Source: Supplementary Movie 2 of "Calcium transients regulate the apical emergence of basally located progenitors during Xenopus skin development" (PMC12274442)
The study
The authors image living Xenopus laevis embryos to ask whether intracellular calcium has a role when progenitor cells lying beneath the skin surface join the overlying epithelium (apical emergence). Multiciliated cells (MCCs) are the main cell type studied.

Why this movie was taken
To follow calcium specifically in MCCs, embryos were injected with DNA in which the MCC-specific a-tubulin promoter (atub) drives the reporters. Red is atub:GECORED, a genetically encoded calcium indicator that is brighter when calcium rises. Green is atub:UtrGFP, a utrophin-based reporter that binds F-actin and also marks MCCs. Cells without either reporter are not visible. One panel, both channels merged, confocal live imaging. No drug treatment is indicated. The printed clock runs from 0 to 1440 s over 49 frames, about 30 s apart. No scale bar is shown. The exact stage is not stated for this movie; related recordings began at about stage 19.

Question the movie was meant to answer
Does the calcium signal in MCCs change over time, and if so, in which cells and how?

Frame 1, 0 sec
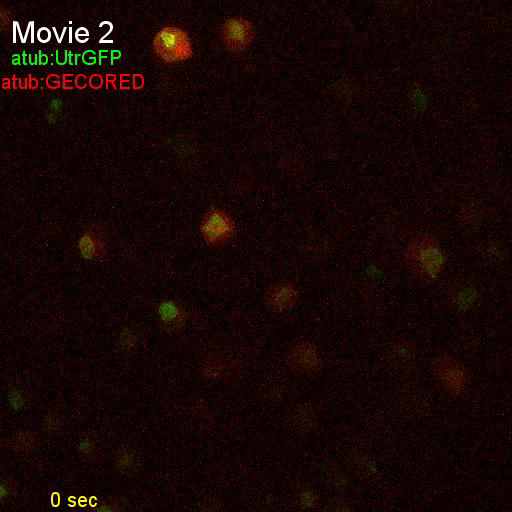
The embryonic *Xenopus* skin is a two-layered epithelium, and the cells reporting here are multiciliated cells (MCCs). From other work, MCCs are specified in the inner layer, move outward, wedge between the outer cells at their junctions, then expand an apical surface using a growing actin network before building cilia. Calcium could plausibly act in this sequence, since it can regulate actomyosin contractility, actin assembly and adhesion. The movie asks whether MCC calcium is steady or changes over 24 minutes, and whether cells change together or individually.

At the start, the MCCs sit as scattered single cells, separated by unlabelled neighbours that probably include outer-layer cells and MCCs that missed the injected DNA. Several carry a compact UtrGFP-rich patch within or beside a broader GECO-RED halo, which fits F-actin concentrated at a small, perhaps emerging apex above a wider cell body, though this single view cannot confirm depth. GECO-RED is strong in one MCC, moderate in a few others, and faint in many that still show UtrGFP. That spread may reflect calcium, but uneven plasmid inheritance, promoter activity and focal depth would also produce it. Only changes within the same cell, judged against its UtrGFP, can reveal calcium dynamics.

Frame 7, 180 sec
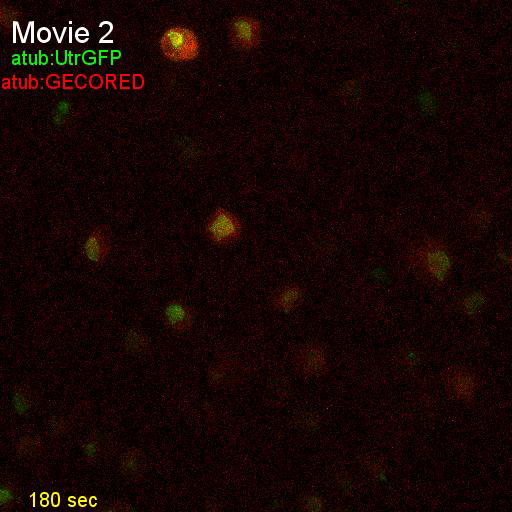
The MCCs hold a quiet calcium baseline over these three minutes: no cell shows a GECO-RED rise that stands clear of frame-to-frame flicker, and the cells that were faint stay faint. The brightest MCC remains the brightest throughout, so its strong signal is not the peak of a brief spike. It could be sustained high calcium, or simply more reporter inherited from the injected DNA. The absence of events here doesn't exclude calcium signalling, because transients much shorter than the 30 s sampling interval could be missed, and slower ones may be infrequent.

The UtrGFP-rich patches also persist at about the same size, so no MCC measurably expands its actin-rich domain, as expected if apical growth takes much longer than minutes. The MCCs shift together while keeping their spacing, which points to movement of the whole skin or embryo rather than individual migration. Slight changes in outline and halo may therefore come from small changes in focal depth. This interval provides a baseline for judging later changes cell by cell.

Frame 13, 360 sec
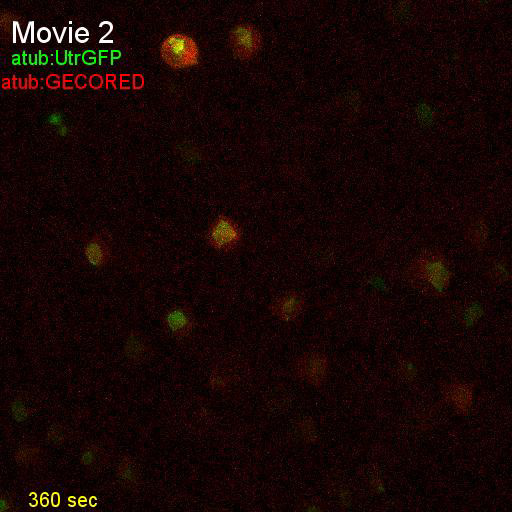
One MCC now shows what looks like a brief, cell-autonomous calcium rise. At 270 s, the small oval MCC to the side of the diamond-shaped one brightens by about 80% in GECO-RED across its UtrGFP-rich domain, then returns to baseline by 300 s. Its UtrGFP, outline and position hold, and the diamond-shaped MCC and other neighbours stay steady, so a focal shift, tissue movement or a field-wide brightness change is unlikely. Because only one sample captures it, the rise lasted less than about a minute and its true peak and shape are unknown. Release from internal stores or a short opening of membrane channels could produce such a pulse, with pumps then clearing the calcium; the movie can't say which.

The oval cell's actin-rich domain doesn't visibly contract, expand or shrink, so no mechanical consequence is evident yet. The brightest MCC stays high throughout, and the shared drift continues. Calcium activity here appears sporadic and individual rather than a wave passing through the MCCs. Separately, a small UtrGFP pair reorients: between 240 and 300 s its brighter spot swings across to the other side of its dimmer partner, without a GECO-RED rise, so this actin-rich structure is mobile in its own right.

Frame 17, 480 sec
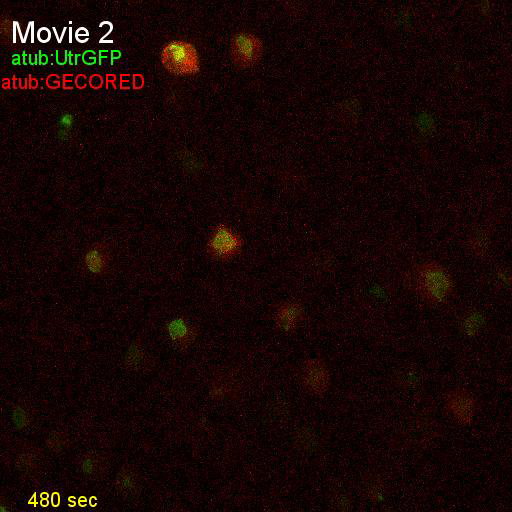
A second MCC now shows a brief calcium rise, supporting sporadic, cell-by-cell activity. At 420 s a broad, faint MCC, separated from the diamond-shaped cell by one smaller MCC, nearly doubles its GECO-RED and is back at baseline by 450 s. The smaller MCC and other neighbours show no matching rise, and the oval cell does not fire again. The broad MCC carries little UtrGFP, but that weak signal does not change during the pulse, which favours calcium over a focal shift. The two events are 150 s apart in separated cells, so nothing here suggests a spreading wave.

The small UtrGFP pair reorients again: its brighter spot swings back around its dimmer partner, mostly between 390 and 420 s, then holds. This could be a motile protrusion, a small cell or a fragment. It shows no clear GECO-RED rise, so its movement cannot be tied to calcium. The larger actin-rich domains remain essentially unchanged.

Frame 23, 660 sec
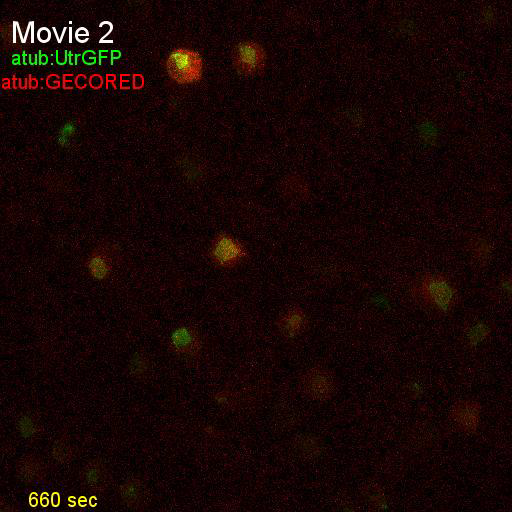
The MCCs return mostly to their quiet calcium baseline, with no clear repeat of the earlier pulses in the oval cell or the broad, faint MCC. One probable new rise appears at 660 s: an almost invisible MCC between the diamond-shaped cell and the brightest MCC's neighbour gains a faint, broad GECO-RED signal. It was barely hinted at around 510 s. The rise is clearer than chance fluctuation in empty skin, but with so little UtrGFP a focal change cannot be excluded. Its immediate neighbours do not brighten, which still favours activity in single cells over a wave.

The small UtrGFP pair keeps reorienting: the brighter part lies to one side of its dimmer partner from about 540 to 600 s, then swings to the other by 660 s. Such back-and-forth motion suggests a loosely anchored cell or actin-rich protrusion, still without a GECO-RED rise. The larger MCCs keep their actin-rich domains while drifting together.

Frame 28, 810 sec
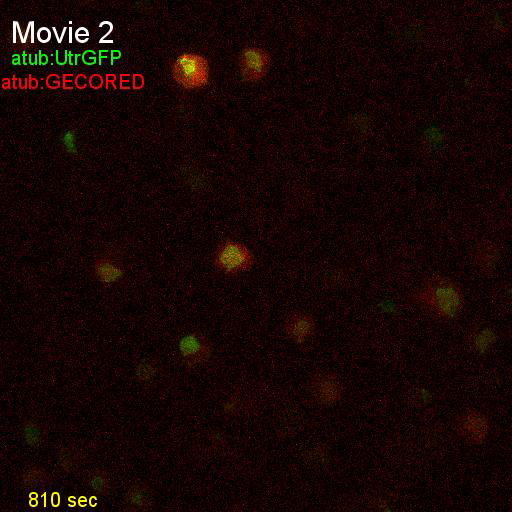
The broad, faint MCC pulses again: at 690 s the same cell that fired at 420 s brightens by about 75% in GECO-RED across its body and is back at baseline by 720 s. One MCC can therefore clear its calcium and fire again, here after 270 s. The nearly invisible MCC that rose at 660 s is back at its baseline by 690 s, so that event was also short. The smaller MCC lying between these two cells stays steady, which argues against a wave spreading cell to cell, though 30 s sampling could miss a fast relay. Fast clearance, probably by calcium pumps, would explain the single-frame duration.

Between about 660 and 750 s the oval MCC's actin-rich domain changes from an ellipse to a wedge with a pointed corner. Its area changes little, so this is reshaping rather than clear apical growth: cortical remodelling, a change of fit between neighbours, or a change in tilt. It comes more than six minutes after that cell's pulse, so a causal link is unsupported. The small UtrGFP pair swings again between 690 and 750 s, without a visible GECO-RED rise.

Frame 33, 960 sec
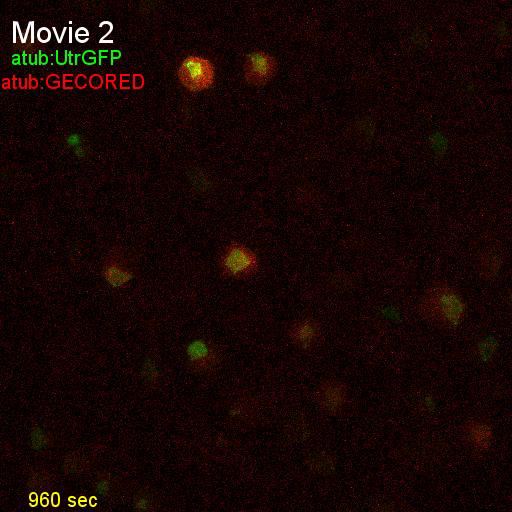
The broad, faint MCC fires a third time: at 870 s its GECO-RED rises by about 70% across its body and is near baseline by 900 s, 180 s after its previous pulse. Its UtrGFP does not change and its neighbours do not rise with it, so the calcium source probably lies within that cell. The nearly invisible MCC between the diamond-shaped cell and the brightest MCC's neighbour also brightens again at 930 s, partly persisting at 960 s. This is close to the size of its 660 s rise and above the fluctuation of empty skin, so a second MCC probably fires repeatedly, though its UtrGFP is too weak to rule out focus. The diamond-shaped MCC shows a rise of only about 10% at 900 s, too small to call a pulse.

The oval MCC keeps its wedge-shaped actin-rich domain, so that change was not momentary flicker, though sustained tilt remains possible. In the small UtrGFP pair, the parts lie close together until 870 s, then separate into a bright, rounded spot and a dimmer partner, again without visible GECO-RED.

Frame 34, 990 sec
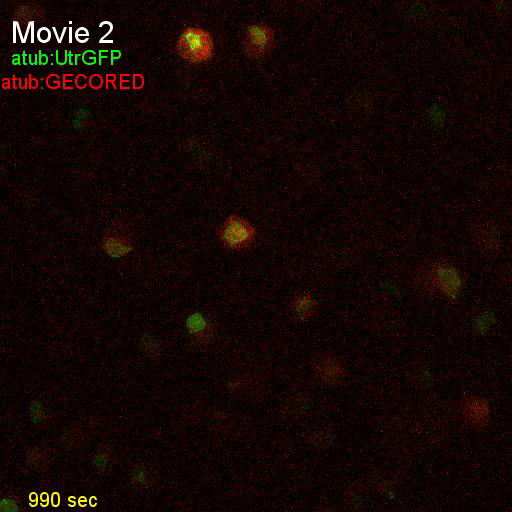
Most MCCs sit at their calcium baseline, but two edge upward. The GECO-RED-dominant MCC farther out, beyond the broad one, rises by about 20%, and the diamond-shaped MCC by about 10%, while the brightest MCC and its neighbour measure slightly dimmer. These may be the start of pulses, but one sample cannot show that. The nearly invisible MCC has fallen back to baseline, so its 930 s rise lasted about a minute or less. The broad, faint MCC stays quiet.

All MCCs jump together by about one cell diameter, against their slow drift, and the background level drops at the same moment. The recording was therefore probably interrupted and re-centred, so the jump is not evidence of tissue movement or of a stimulus, and small brightness changes across it need caution. The small UtrGFP pair loses its bright, rounded spot and two dim parts remain; rotation or retraction is possible, but so is a new focal plane. The oval MCC keeps its wedge-shaped actin-rich domain across the break, which makes a passing tilt a less likely explanation for that shape.

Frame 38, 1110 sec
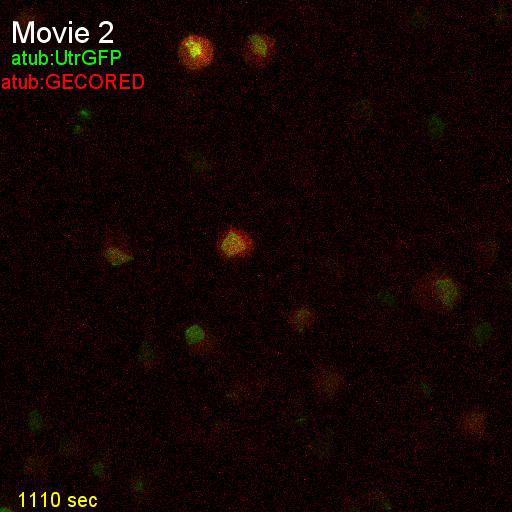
The diamond-shaped MCC now becomes active. Its GECO-RED peaks at 1020 s, about a third above its earlier baseline, stays slightly raised through 1050 and 1080 s, and peaks again at 1110 s, about a quarter above baseline. Its UtrGFP does not brighten at either peak and nearby MCCs stay level, so calcium is a better explanation than focus. Two closely spaced peaks with incomplete recovery suggest repeated release or entry before pumps fully restore baseline. The GECO-RED-dominant MCC farther out fires separately: it dims by 1020 s, brightens by about 75% at 1050 s, and is at baseline by 1080 s. At 1080 s the nearly invisible MCC rises again, for the third time, and has lost the signal by 1110 s; its weak UtrGFP still leaves a focal change possible. Different MCCs thus fire at different times, within a couple of minutes, without a shared peak.

The small UtrGFP pair separates and one part regains a compact bright spot by 1110 s, so the earlier loss was temporary. In the brightest MCC, GECO-RED shows no pulse while the actin-rich patch shifts closer to the cell's centre, reflecting either apical repositioning or a changed viewing tilt.

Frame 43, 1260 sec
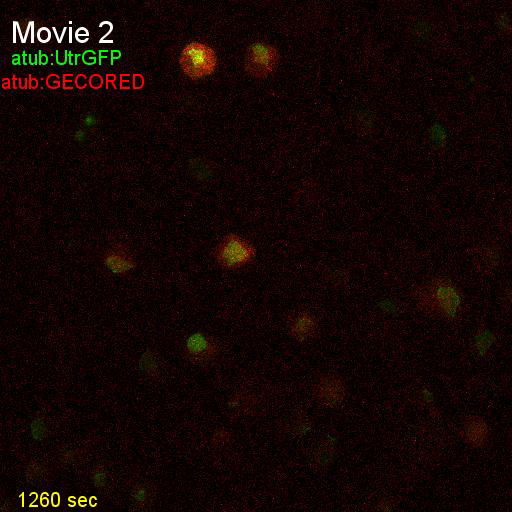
The broad, faint MCC pulses for the fourth time: at 1140 s its GECO-RED roughly doubles across its body and is back at baseline by 1170 s. Its UtrGFP and its neighbours hold steady, so the pulse again appears cell-autonomous. By the printed clock it comes 270 s after the 870 s pulse, but the recording discontinuity lies between them, so that interval is less secure. The cell is repeatedly excitable, without a regular enough spacing to call an oscillation.

The diamond-shaped MCC returns to baseline between 1110 and 1140 s while its UtrGFP persists, which fits rapid calcium clearance after its 1110 s peak, and it stays quiet to 1260 s. The nearly invisible MCC shows a borderline GECO-RED signal at 1230 s, gone by 1260 s; it adds only weak support for repeated activity there. The far GECO-RED-dominant MCC does not fire again.

The larger actin-rich domains show no lasting expansion, so no pulse yet has a visible mechanical consequence.

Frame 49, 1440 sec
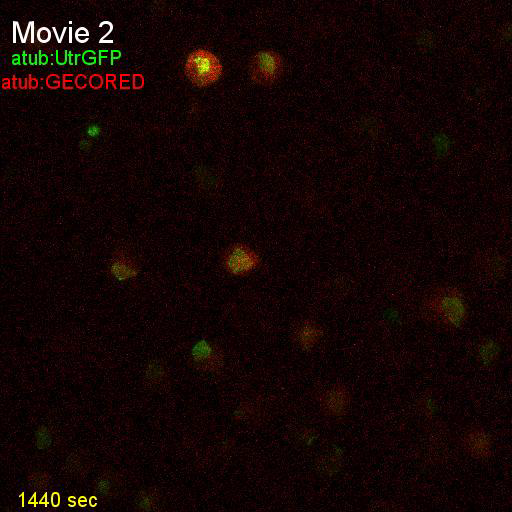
MCC calcium rises in brief pulses within individual cells, and some MCCs pulse repeatedly. The broad, faint MCC brightens by about 75% in GECO-RED at 1290 s and is near baseline by 1320 s. This is its fifth pulse, after 420, 690, 870 and 1140 s, giving clock intervals of 270, 180, 270 and 150 s: recurrent, but not clearly rhythmic.

The diamond-shaped MCC gives its largest pulse at 1320 s: GECO-RED rises by about half across its actin-rich domain and halo, remains about a quarter raised at 1350 s, then settles by 1380 s. Its outline holds, UtrGFP does not brighten and nearby MCCs stay steady, so a focal shift is unlikely. Rapid calcium entry or release followed by slower pumping would fit. It follows smaller peaks at 1020 and 1110 s, making this a second clearly repeating MCC.

No actin-rich domain visibly contracts or expands with these pulses. In related work, light-induced calcium entry made MCC apices contract and then re-expand (PMC11942550); a brief response could fall between these samples. The small UtrGFP pair's spot brightens by 1410–1440 s without visible GECO-RED. Whether the pulses promote apical emergence remains untested here.

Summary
The embryonic *Xenopus* skin contains scattered MCCs, which in other work join the surface layer by wedging between outer cells and expanding an actin-rich apex. Here many MCCs carry a compact UtrGFP patch beside or within a broader GECO-RED halo, as expected for a cortical actin domain above a wider cell body. Their calcium stays near baseline through 180 s. Brief rises then appear in single cells: the oval MCC at 270 s; one broad, faint MCC five times, at 420, 690, 870, 1140 and 1290 s; the diamond-shaped MCC at 1020, 1110 and, most strongly, 1320 s; and a GECO-RED-dominant MCC farther out at 1050 s. Most pulses occupy one sample, so calcium entry or release is probably followed by quick clearance. The brightest MCC stays high throughout without a pulse. The MCCs drift together; their abrupt jump at 990 s coincides with a background change and is probably a break in the recording. No actin domain visibly contracts or expands with a pulse.

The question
Yes: calcium changes over time in some MCCs, as brief, asynchronous rises rather than a sustained trend or a visible wave. Other work likewise reports stochastic calcium bursts in individual *Xenopus* MCCs (PMC11942550). The best evidence is the diamond-shaped MCC at 1320–1350 s, the oval MCC at 270 s and the five pulses of the broad MCC, because UtrGFP and neighbours hold steady. The rises at 660, 930 and 1080 s in the nearly invisible MCC exceed background fluctuation but are faint; 510 and 1230 s are borderline. Sampling every 30 s hides pulse shape and could miss fast events, while focal shifts affect faint cells. Non-MCCs carry no reporter, so MCC specificity is untested, as is any role in emergence.

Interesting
1. One broad, faint MCC pulses five times at clock intervals of 270, 180, 270 and 150 s, and the diamond-shaped MCC three times, while most MCCs stay silent. This could mean that excitability varies between MCCs, perhaps with emergence stage. Repetition is well supported; rhythm or acceleration is not, and one interval in the broad MCC spans the recording break. Faster volumetric imaging with a calcium-insensitive reference, plus blocking store release or calcium entry, would test timing and source.

2. The small UtrGFP pair repeatedly swings from about 240 s, separates and recompacts without visible GECO-RED. It may be an exploratory protrusion, a loosely anchored cell or a fragment. The movement is clear, the identity uncertain, and low GECO-RED expression could hide calcium. A membrane marker with z-stacks and actin inhibition would help.

3. The oval MCC's actin domain turns from an ellipse into a wedge between about 660 and 750 s and stays so to 1440 s with little change in area. In the brightest MCC, the actin patch moves from about a third of the cell radius off centre to near the centre, mostly after 900 s and without a calcium pulse. These could reflect insertion between neighbours or cortical remodelling, but lasting tilt is possible; confidence is low. Labelling junctions and reconstructing depth would distinguish these, and triggering calcium optically in single MCCs would test whether pulses cause such changes.

